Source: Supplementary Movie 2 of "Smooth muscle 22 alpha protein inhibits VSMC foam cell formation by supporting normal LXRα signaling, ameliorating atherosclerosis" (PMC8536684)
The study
The authors compare vascular smooth muscle cells (VSMCs) from wild-type mice and from mice lacking SM22α, a protein involved in actin filament assembly. They ask whether SM22α and the actin cytoskeleton affect where LXRα, a transcription factor that controls cholesterol genes, is found in the cell.

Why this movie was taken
It is the SM22α-knockout half of a pair of photobleaching (FRAP) recordings; Supplementary Movie 1 is the wild-type half. A cultured knockout VSMC expresses LXRα-GFP (green; brightness reports the amount of unbleached tagged protein). According to the figure legend, cells in these experiments were pretreated with LMB (leptomycin B, a blocker of nuclear export) so that import could be measured. Single green-channel panel. Scale bar 10 µm. The frame interval, the bleached region and the time of the bleach are not stated; the file has 28 frames, about 13 of them distinct.

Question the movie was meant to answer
In a cell without SM22α, how does LXRα-GFP fluorescence in the nucleus and the cytoplasm change over time in the photobleaching recording?

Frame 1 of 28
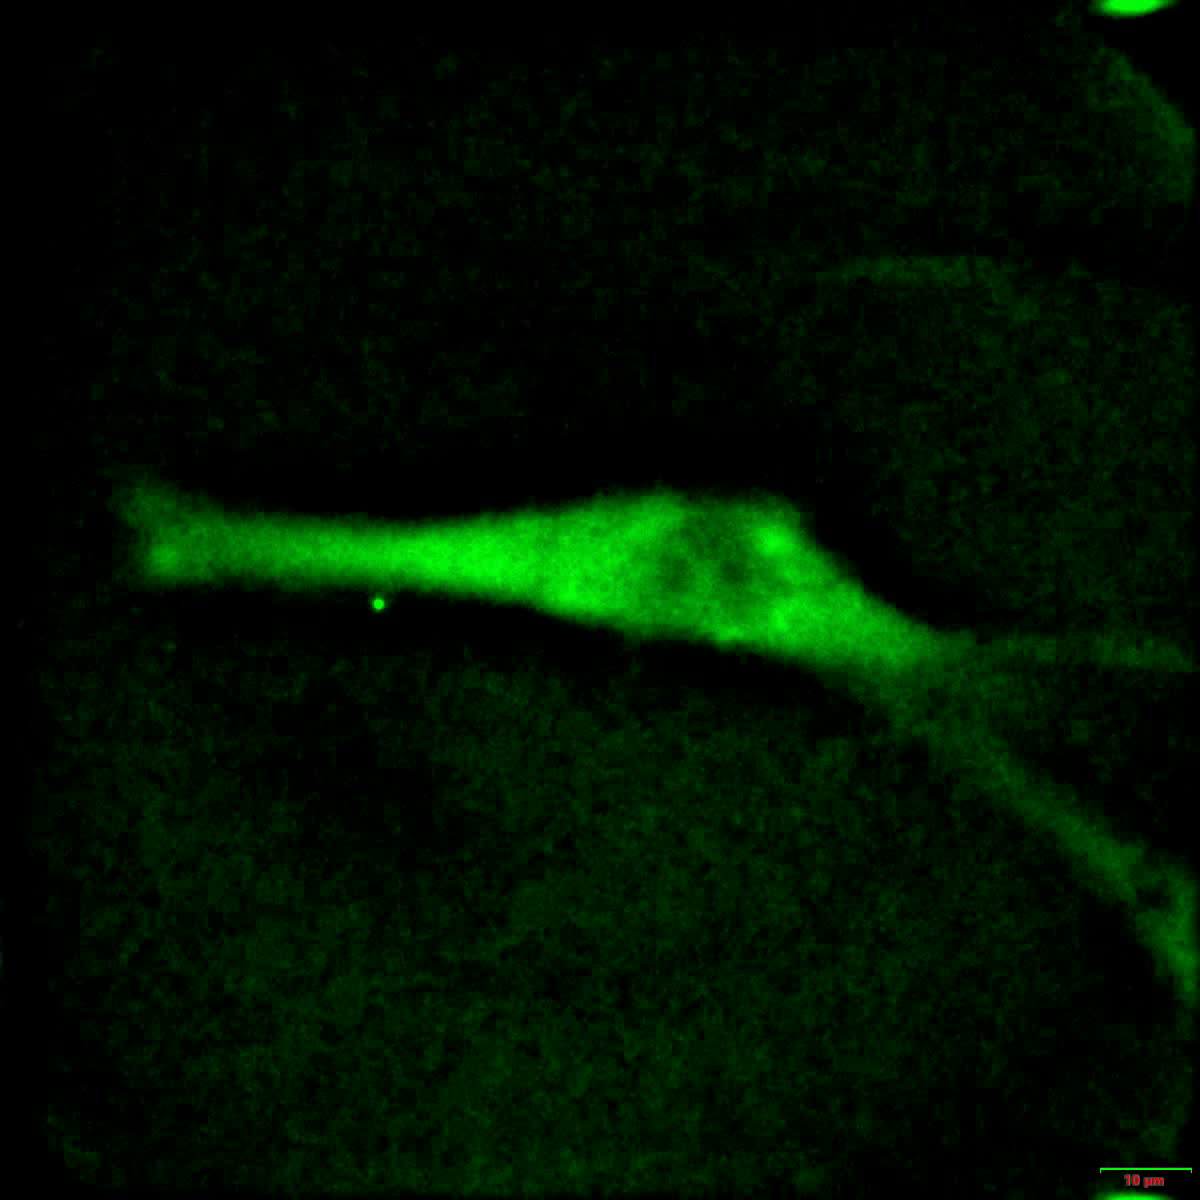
This cultured smooth muscle cell lacks SM22α, which normally helps actin assemble into filaments, and it carries the cholesterol-gene regulator LXRα tagged with GFP. From other work, LXRα pairs with RXR on DNA to switch on genes such as the cholesterol exporter ABCA1, so it acts only once inside the nucleus. The fusion protein, roughly 75-80 kDa, is probably too large to diffuse freely through nuclear pores and needs importin-driven transport. LMB blocks the exportin CRM1, so a nuclear gain after bleaching would mainly report import, provided the nucleus was the bleached region. The experiment asks how readily the receptor enters when the actin network lacks SM22α.

At this moment LXRα-GFP fills the cytoplasm of the long, spindle-shaped cell and is weaker in the nucleus, a dimmer oval in the cell's widest part. Darker patches inside it are probably nucleoli, which exclude the receptor. Brighter cytoplasm flanks the nucleus, perhaps because the cell is thicker there or holds more receptor. The weak nuclear signal could mean that little receptor resides there, or that the nucleus has already been bleached; the bleach time is unknown, so one frame cannot decide. The remaining nuclear signal may also include out-of-focus cytoplasm above and below.

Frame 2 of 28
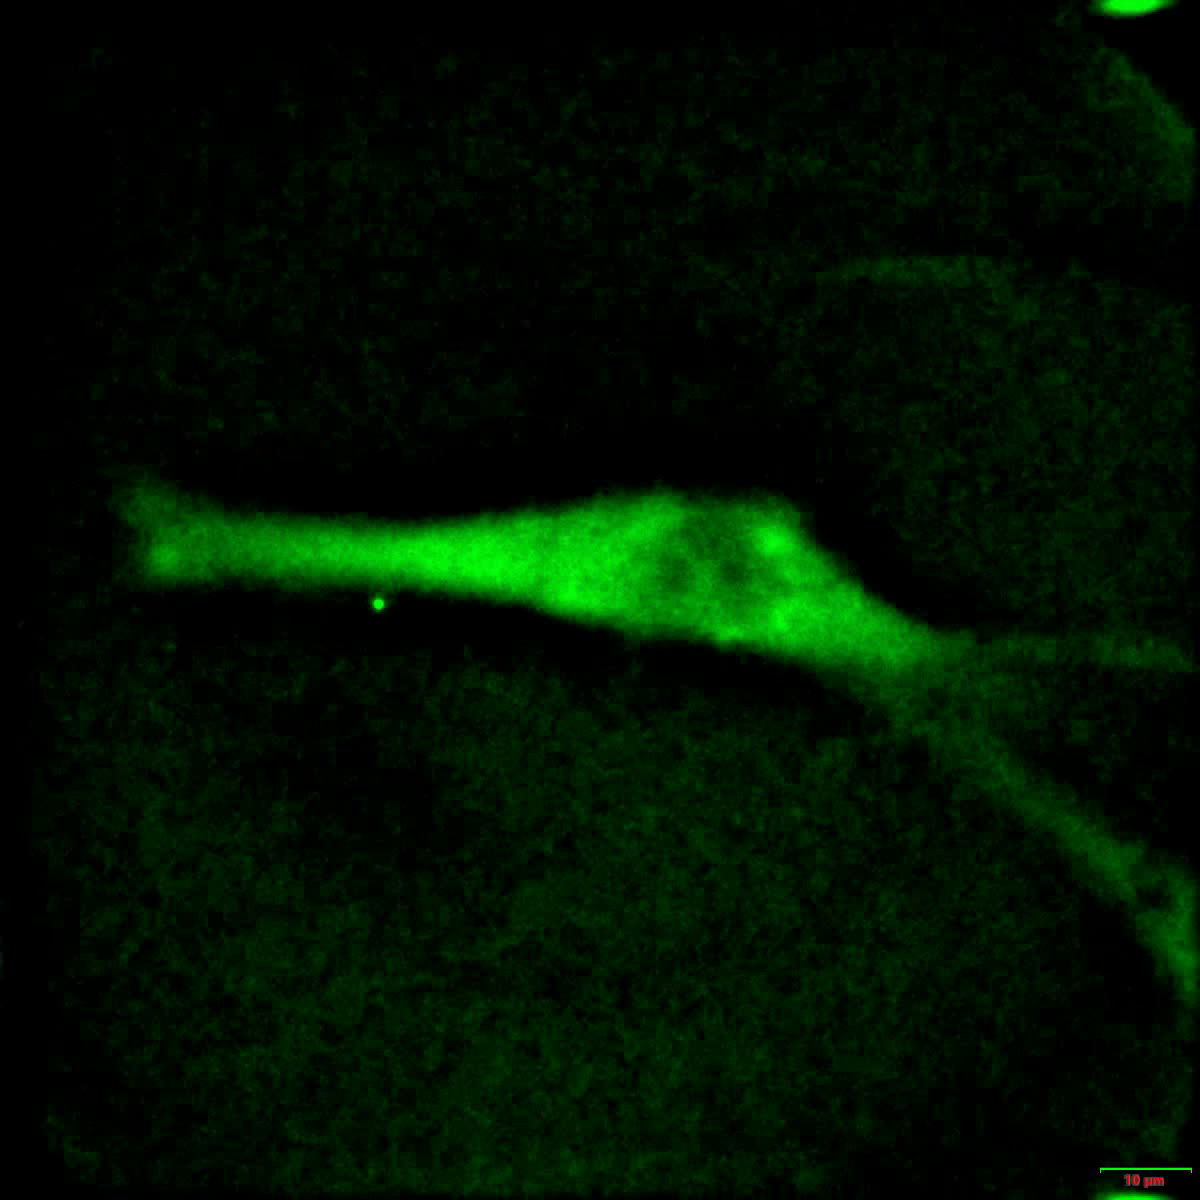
LXRα-GFP has not measurably redistributed: the nucleus is still the dimmer oval with its darker, probably nucleolar patches, the cytoplasm on either side is just as bright, and the cell's thin processes keep their shape and faint signal. This frame matches the last so closely that it is probably a repeat of the same exposure, since only about 13 of the 28 frames are distinct. The lack of change therefore says nothing about how fast the receptor crosses the nuclear envelope without SM22α, and it should not be read as blocked import or as a steady state. Nor does it show whether the nucleus has already been bleached. A later drop in one compartment would mark the bleach, whereas a nuclear rise with no preceding drop would suggest that recovery was already under way.

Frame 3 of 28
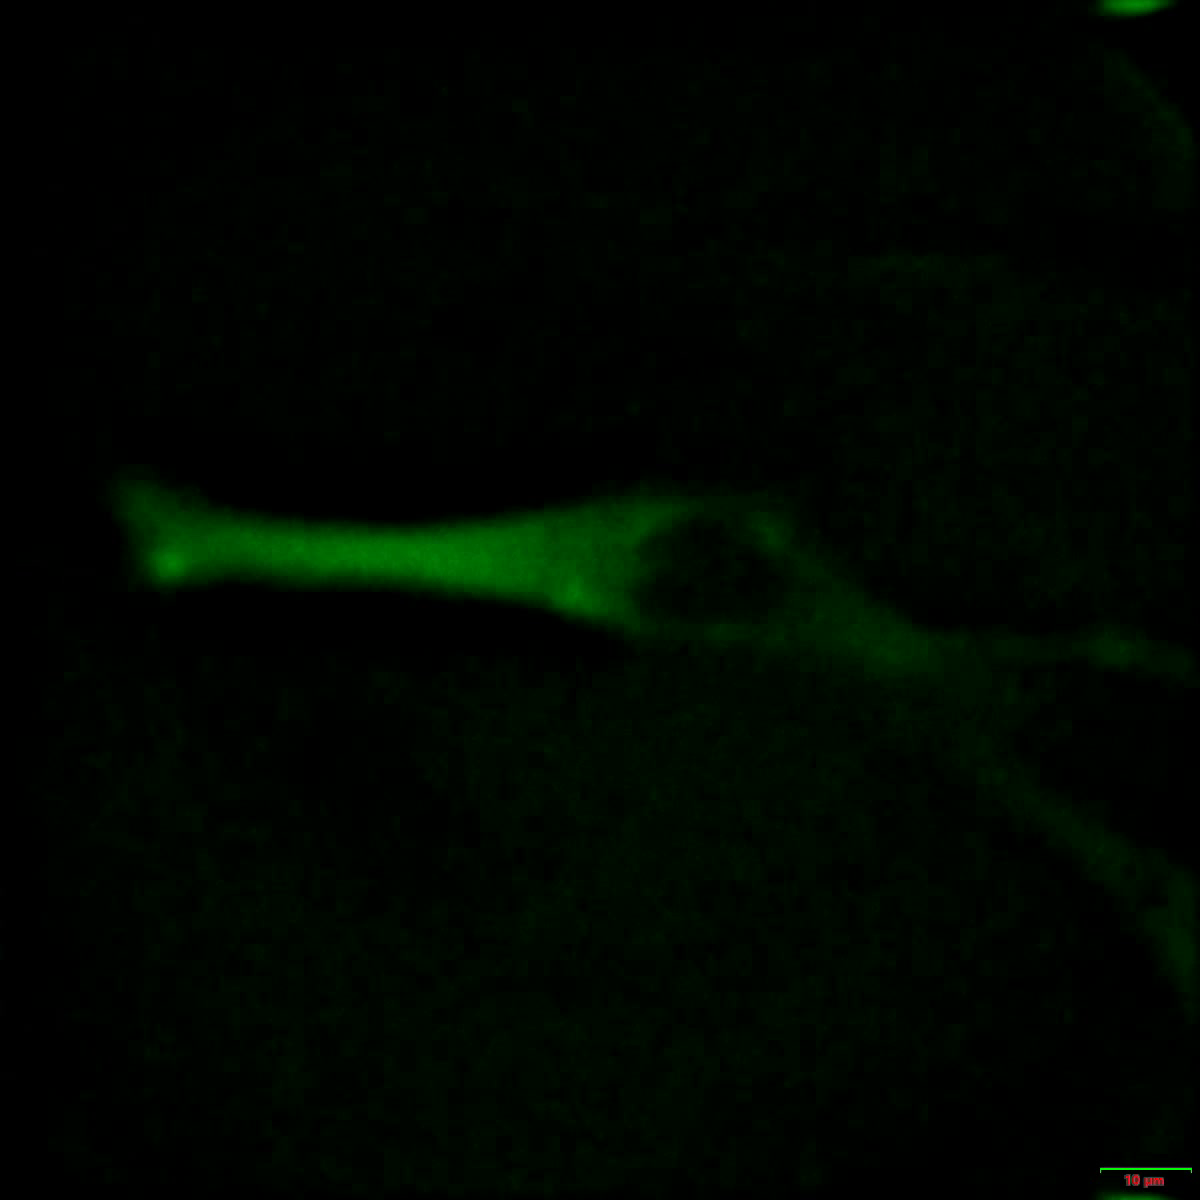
The receptor has almost certainly just been photobleached in and around the nucleus: LXRα-GFP there falls to about a twelfth, close to background, leaving a sharp dark oval rimmed by thin, faint cytoplasm. The protein is probably still present but no longer fluorescent. Frames 1 and 2 therefore look pre-bleach, which argues against my earlier suggestion that the nucleus had already been bleached.

The whole field dims at the same step. Neighbouring cells, which lie outside any plausible bleach region, drop to about a third, so imaging or display probably changed and absolute brightness cannot be compared across the bleach. The long arm keeps about half to three-quarters of its signal, more than the neighbours, so it shows no sign of having been bleached. The rim along one side of the nucleus and the cytoplasmic cone beyond it fall to about a sixth, a real loss. The laser probably hit cytoplasm beside, above and below the nucleus.

The arm is brightest away from the nucleus and fades toward it, as expected if mobile receptor has already mixed with the bleached pool. The nucleus fills most of the cell's width, so it may slow resupply to the far side. The arm now holds the main visible reservoir of fluorescent receptor, and import is not yet detectable.

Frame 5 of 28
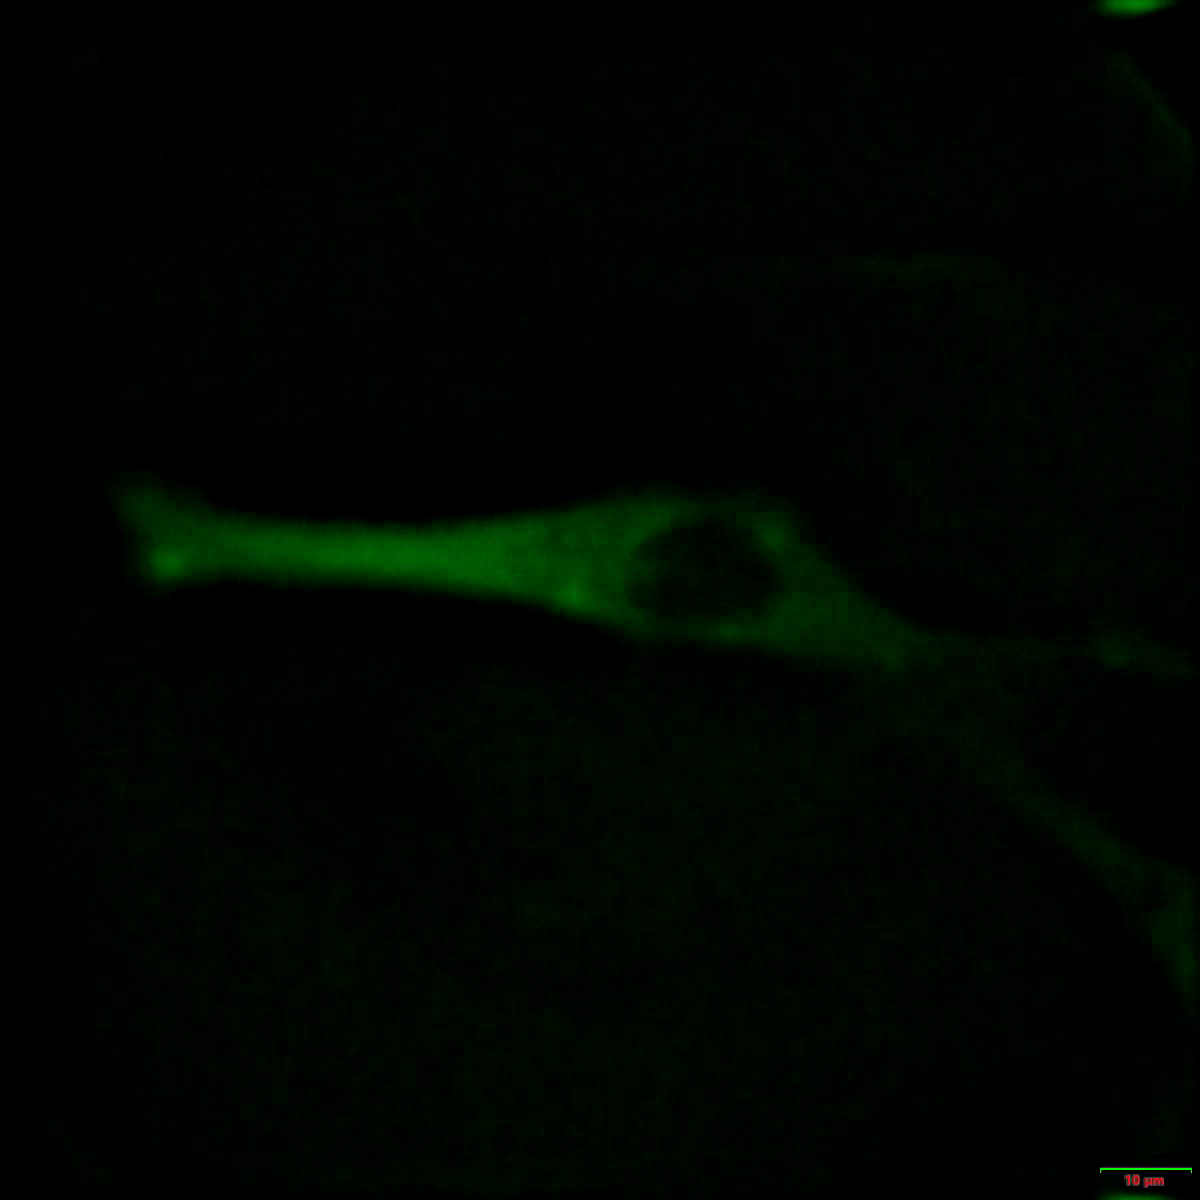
Unbleached LXRα-GFP is spreading through the cytoplasm faster than it enters the nucleus. The part of the cone next to the nucleus brightens by up to half, and the thin cytoplasm along one side of the nucleus gains about a third, while neighbouring cells dim by about a quarter. General dimming cannot produce that gain, so receptor is moving into the bleached cytoplasm. The arm fades by no more than the neighbours do, so its loss alone is not evidence of outflow, but it remains the largest source.

The outer cone and the thin processes dim by about a third, slightly more than the neighbours, so they may also be giving up receptor to the depleted zone. The nucleus would then be refilled around from both ends of the cell. Much of the receptor therefore seems mobile and probably diffuses through the narrow cytoplasm beside the nucleus, which slows exchange but does not block it. The cone still has only about two-fifths of the arm's brightness, against nearly four-fifths before the bleach.

The nucleus remains dark, and its outline is now more complete because the cytoplasm around it has begun to refill. This fits a nuclear envelope that limits entry of the fusion protein, leaving import as the slower step. Any faint rise inside is too small to separate from out-of-focus cytoplasm. Without a frame interval, this delay cannot be turned into a rate or attributed to SM22α loss.

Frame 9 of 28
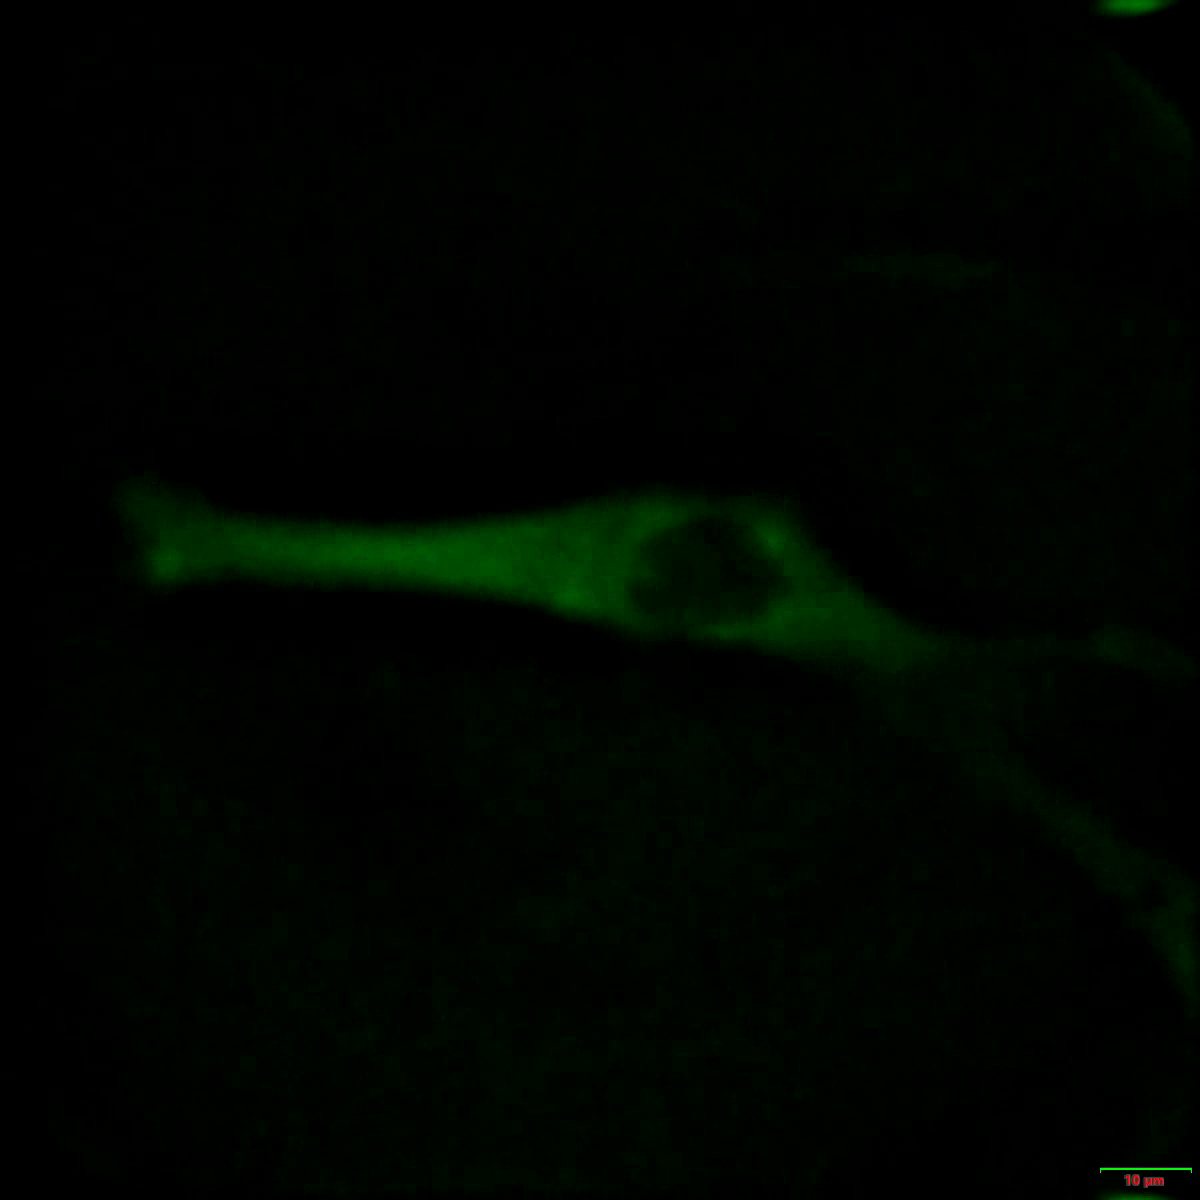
LXRα-GFP is still redistributing through the cytoplasm and has now begun to appear in the nucleus. The cone beyond the nucleus gains about a third while the long arm loses a tenth or more, so the cone rises from about 39% to 58% of the arm's brightness. It was about 78% before the bleach, so mixing is a little over half complete. The exchange is not visibly slowing yet, since this interval, which spans two new exposures, closes at least as much of the gradient per exposure as the first step did. Neighbouring cells dim only slightly, so diffusion rather than imaging explains the opposite changes on the two sides.

The nucleus remains a dark oval, but its signal is up by about half, from roughly 14% to 23% of the arm's brightness. All parts of it brighten, including the centre, and the cytoplasm on the arm side hardly changes, so light from overlying cytoplasm is unlikely to account for the whole gain. This is the first measurable sign consistent with import.

The nucleus has regained only about a quarter of its lost signal relative to the arm, well behind the cone. Fluorescent receptor now surrounds it, so crossing the nuclear envelope is more likely than distant supply to be the limiting step, although the far side is still short of receptor. Retention on cytoplasmic partners could also slow import, but the spreading argues against most of the receptor being firmly anchored.

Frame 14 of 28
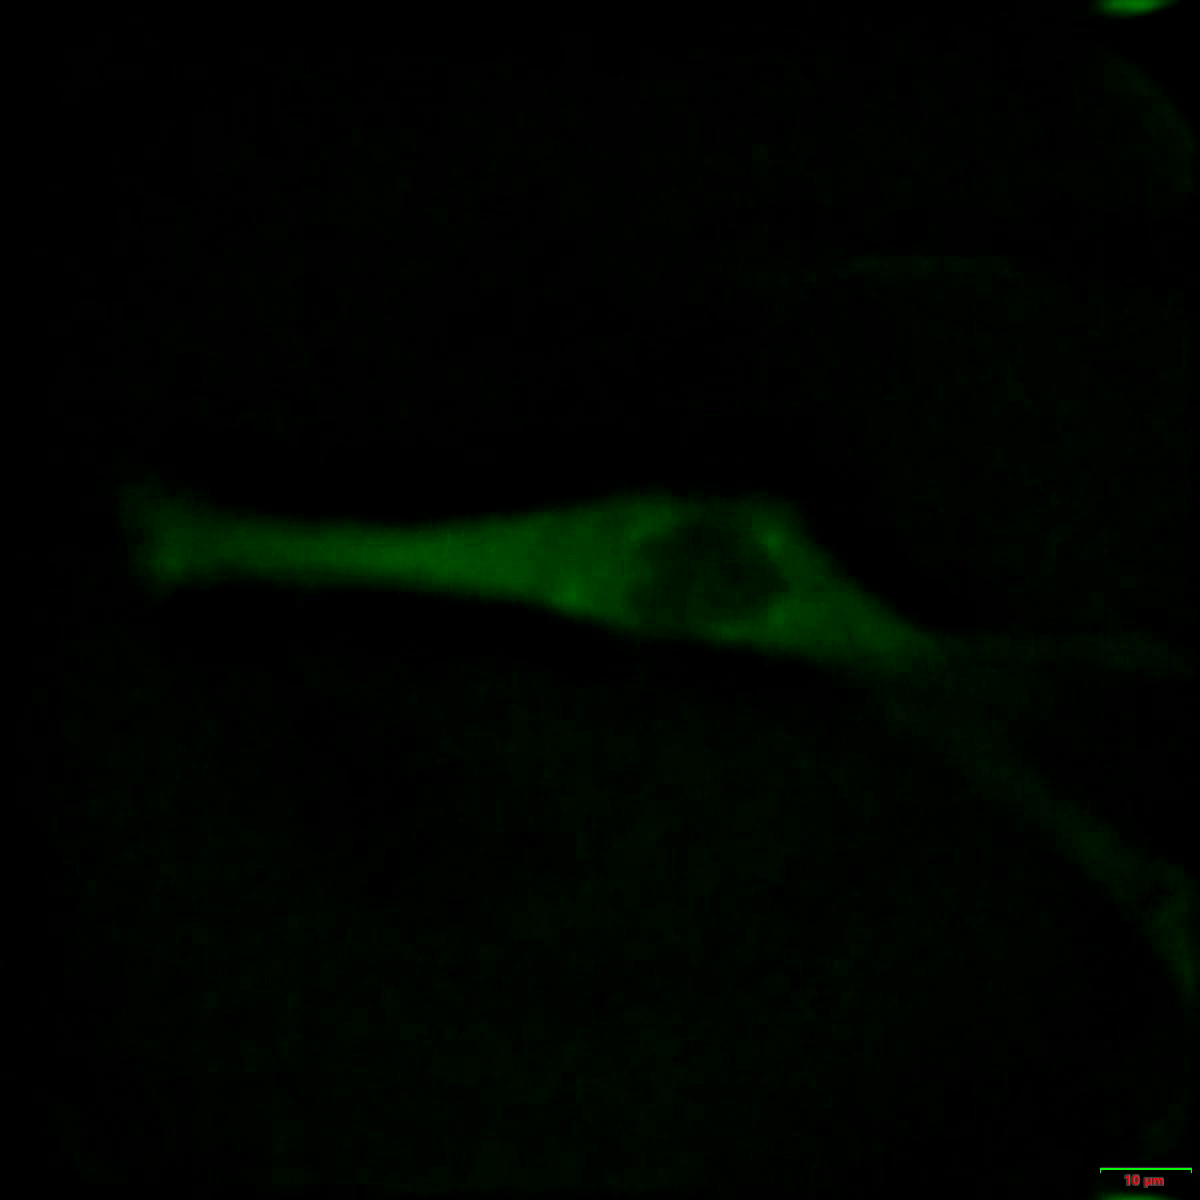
LXRα-GFP is probably entering the nucleus, slowly but measurably. The nucleus brightens by nearly a third while the arm dims by about a tenth and its tip by nearly a fifth, so the nucleus rises from about 23% to 33% of the arm's brightness. Neighbouring cells hold steady, so this is not a general change in brightness. With CRM1 export blocked by LMB, importin-driven entry would fit.

The gain is spread across the nucleus and is, if anything, strongest in its middle. A soluble receptor that mixes freely in the nucleoplasm would look like this, whereas cytoplasm creeping over one edge would not. The cell's edges stay as sharp as before and its bright landmarks stay in place, which gives no support to a focus shift, although some out-of-focus cytoplasm must still contribute to the nuclear signal.

The cone beyond the nucleus stays nearly steady as the arm fades, reaching about two-thirds of the arm's brightness, so cytoplasmic mixing continues more slowly as its gradient runs down. The nucleus has regained about half of its lost signal relative to the arm and the cone about three-quarters, which keeps envelope crossing the likely slower step. Whether SM22α loss changes that rate cannot be judged from this cell alone.

